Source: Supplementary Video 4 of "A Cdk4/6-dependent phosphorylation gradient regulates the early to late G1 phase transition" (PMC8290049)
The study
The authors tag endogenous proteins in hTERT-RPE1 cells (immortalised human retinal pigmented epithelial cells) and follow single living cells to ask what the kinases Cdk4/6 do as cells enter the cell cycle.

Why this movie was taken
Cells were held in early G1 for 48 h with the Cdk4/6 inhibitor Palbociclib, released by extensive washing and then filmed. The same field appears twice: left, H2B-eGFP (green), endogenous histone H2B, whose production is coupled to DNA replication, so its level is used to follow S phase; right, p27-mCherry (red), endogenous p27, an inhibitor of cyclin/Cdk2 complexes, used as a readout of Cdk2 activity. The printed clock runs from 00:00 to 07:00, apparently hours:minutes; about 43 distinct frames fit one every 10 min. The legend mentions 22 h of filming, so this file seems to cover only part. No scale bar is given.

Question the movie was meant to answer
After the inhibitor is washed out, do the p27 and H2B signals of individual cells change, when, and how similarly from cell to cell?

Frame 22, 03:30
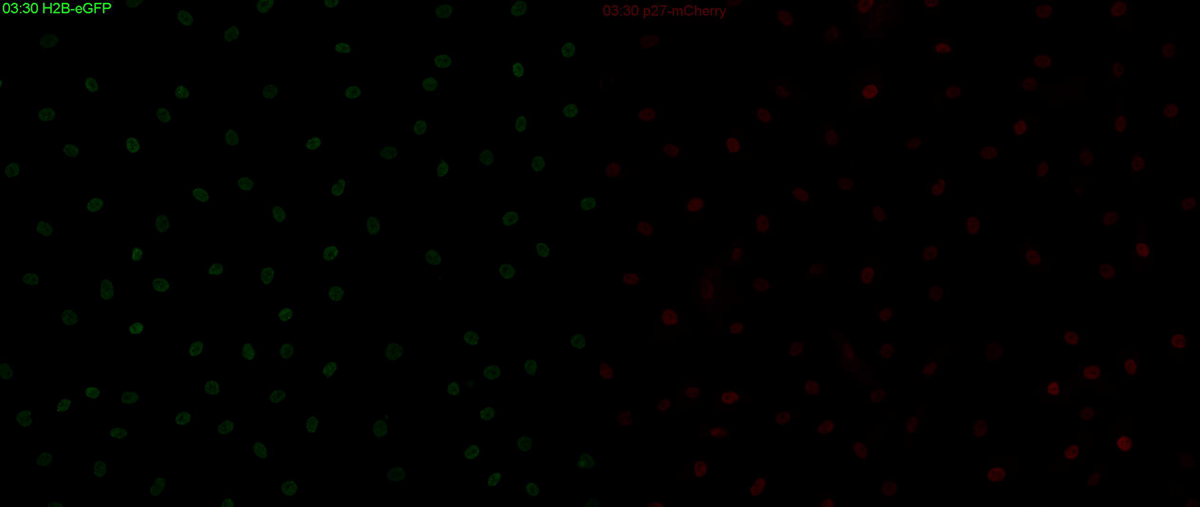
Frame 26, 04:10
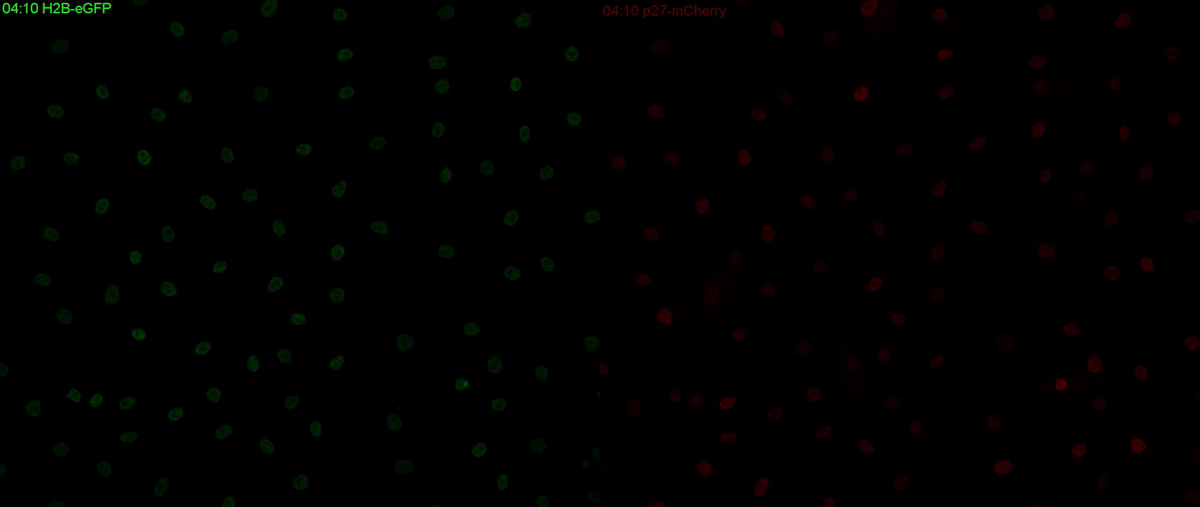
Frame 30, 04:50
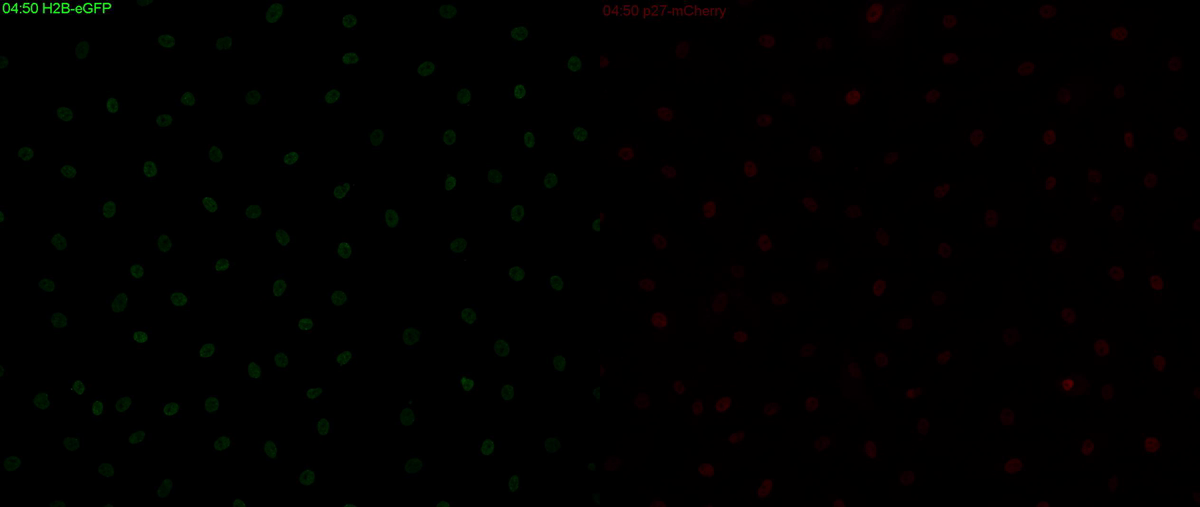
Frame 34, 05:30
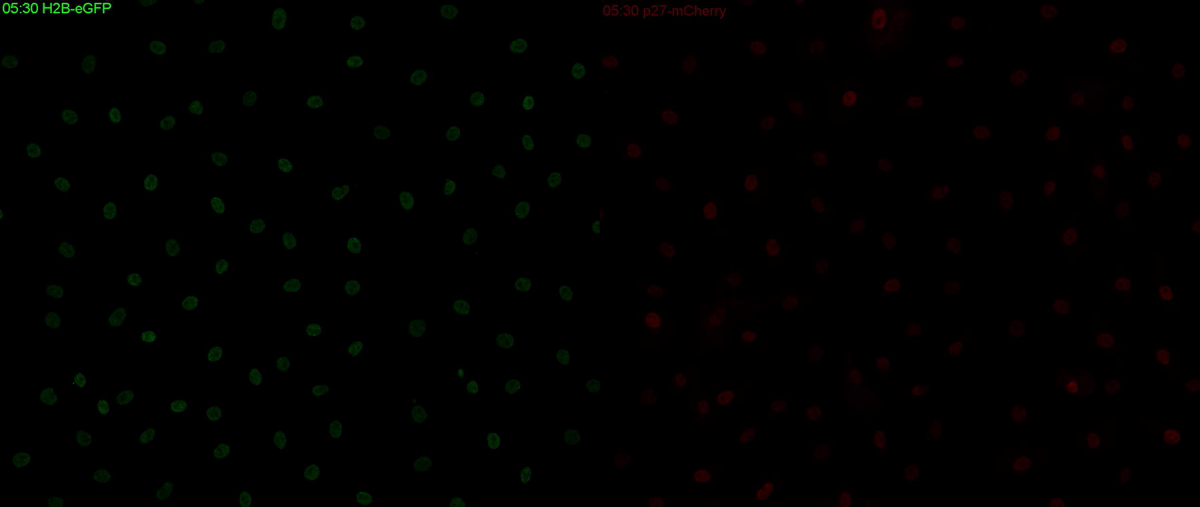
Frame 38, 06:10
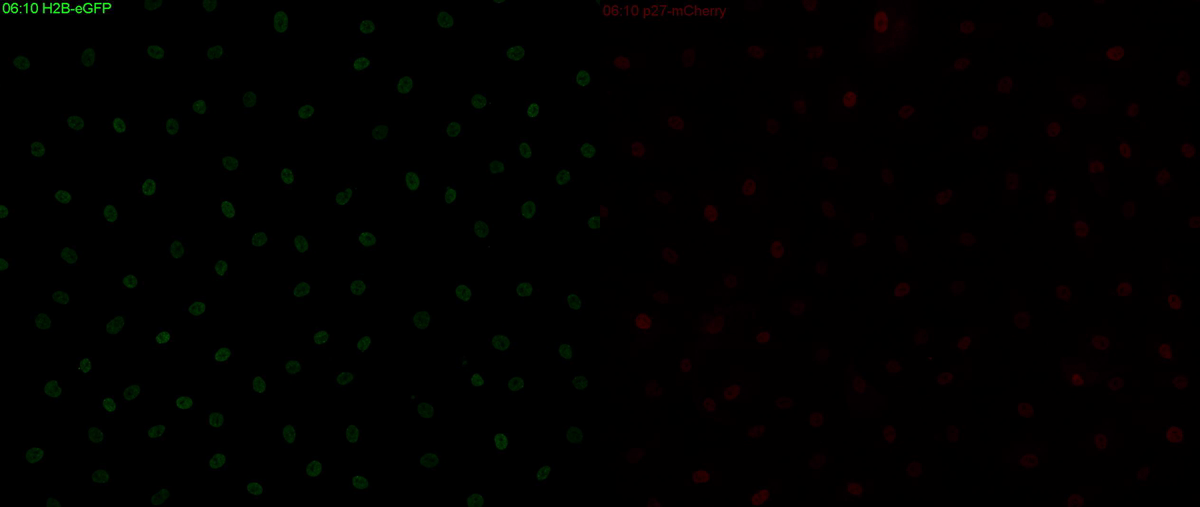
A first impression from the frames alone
Exit timing is individual and is not predicted by the starting p27 level. The cells share a plateau of about three and a half hours, then lose p27 on separate schedules. By 07:00 some are near 30% of plateau while about one in five is undiminished. Starting p27 differs widely and keeps its rank for hours, yet predicts little about later H2B gain; p27-poor cells have no head start and some early responders began p27-rich. If p27 were the limiting brake on Cdk2, low-p27 cells should exit first. Probably something upstream or in parallel sets the time, such as cyclin D, Rb phosphorylation, p21, cell size or inhibitor clearance.

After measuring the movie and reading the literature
Starting p27 does not predict exit time
In one field of human cells washed free of a drug that holds them in G1, the 50 tracked cells that lost the tagged brake protein p27 did so at different times that did not depend detectably on how much they started with, as the source paper already reports.

First, what could not be tested: p27 dose was not altered, no Cdk2, cyclin D, p21 or Rb readout was filmed, and no second release exists among the movies. The claim below is therefore a correlation in one field.

Cells held in G1 by palbociclib and then washed keep their p27 for about three hours and then lose it one by one. The file covers 24 h, so the whole exit can be followed. I tracked nuclei, subtracted local background and corrected a focus dip near 5 h.

The observation holds. Of 57 interior nuclei with p27, 50 halve it by 14 h, mostly between 5.8 and 10 h; even and odd frames agree (rho 0.98). Starting p27 keeps its rank (0.95 at 3.5 h) but does not predict exit: 12 of 25 p27-poor and 12 of 25 p27-rich cells leave before the median, rho -0.10 with a confidence interval of -0.37 to 0.19. A modest link could be missed. Exit times have no spatial pattern.

The interpretation is partly supported. A plain dose brake is unlikely in the normal range of tagged p27; an upstream or parallel timer is inferred, not seen. Several measurements depart from strict independence. Counting the seven non-exiters as late gives rho -0.33, and the p27 maximum comes earlier in p27-rich cells (-0.38). In the brake's favour, one p27-negative nucleus began H2B gain early, and fixed absolute levels are reached later from a high start. The supplement's zygosity PCR suggests an untagged p27 allele may remain, so total p27 is unknown.

All seven interior non-exiters start p27-poor (p=1e-4). Tracing every p27-bright nucleus then exposed three p27-rich late cells at the edges, leaving p=0.06. This is a lead only.

The three siRNA movies are asynchronous. Crude, unchecked tracks gave weak negative correlations in control and siRb and a positive one in siCdk2; I draw nothing from them.

The source paper states the main point in its Results, Fig 1B,C and first Discussion conclusion, and its thesis is a Cdk4/6-dependent step before Cdk2. Figs 2-4, S1 and S3 add no per-cell test of starting p27 against exit time. My numbers differ in detail: breakpoint near 4.3 h rather than 1.8 h, 7 of 57 not exiting by 14 h, and a moderate link between half p27 loss and H2B rise. This re-derives a published result; novelty is low.

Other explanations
(1) p27 is the limiting brake, so low-p27 cells leave first. For: p27-negative nucleus early (n=1, and it may hold untagged p27); absolute thresholds are reached later from a high start. Against: 12/25 vs 12/25, interior non-exiters p27-poor. 10% for the normal range of tagged p27.
(2) Measurement artefact or incomplete tagging hides a link. For: focus dip, clipped black level, possible untagged allele. Against: focus correction, rho 0.98 reliability, null kept for offsets -3 to +6. Total p27 cannot be tested. 15%.
(3) Local washout or crowding. Against: no clustering of exit times (Moran I -0.05, p=0.60), no gradient. Cell-intrinsic drug retention untested. 10%.
(4) Cell size. Starting nuclear area vs exit rho 0.00; growth to 10 h tracks exit (-0.48) but growth accompanies S phase. Cell volume untested. 10%.
(5) Non-exiters are a p21-high or damaged class. For: RPE1 cells held for long in CDK4/6 inhibitor include some that stay in G1 and raise p21. Against: that paper finds 48 h largely reversible. Untested here; 40% for those 7 cells.

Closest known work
PMC8290049 (source, opened): nearest; same movie, same claim, same plot. Left as new: only the weak lead on non-exiters.
PMC4802413 (Barr 2016, passages read): tagged p27 in HeLa; p27 loss as Cdk2-driven switch, timing controlled by cyclin E; no test of starting p27 after release in those passages.
PMC8596008 (passages read): palbociclib arrest without p21/p27; about arrest, not release timing.
PMC8922273 (passages read): RPE1 release from CDK4/6 inhibitors, variable G1 exit, some never leave after long treatment, p21 raised; no per-cell p27 in those passages.
PMC8490506 (passages read): endogenous p27/Ki67 in melanoma; no release-timing test found.

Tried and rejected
Spatial clustering, position, starting nuclear area and starting H2B as predictors: none. A fixed p27 threshold at H2B onset: absolute CV 0.51, fractional 0.43, no sharp threshold. Density and speed of non-exiters: no difference. 'p27-poor cells fail to exit' as headline: rejected after tracing edge cells. Positive H2B gain vs starting p27 (rho 0.29): due to non-exiters, 0.04 in exiters. First breakpoint run failed on one edge cell, rerun. Asynchronous movies as support: rejected, tracks unchecked and siCdk2 opposite.

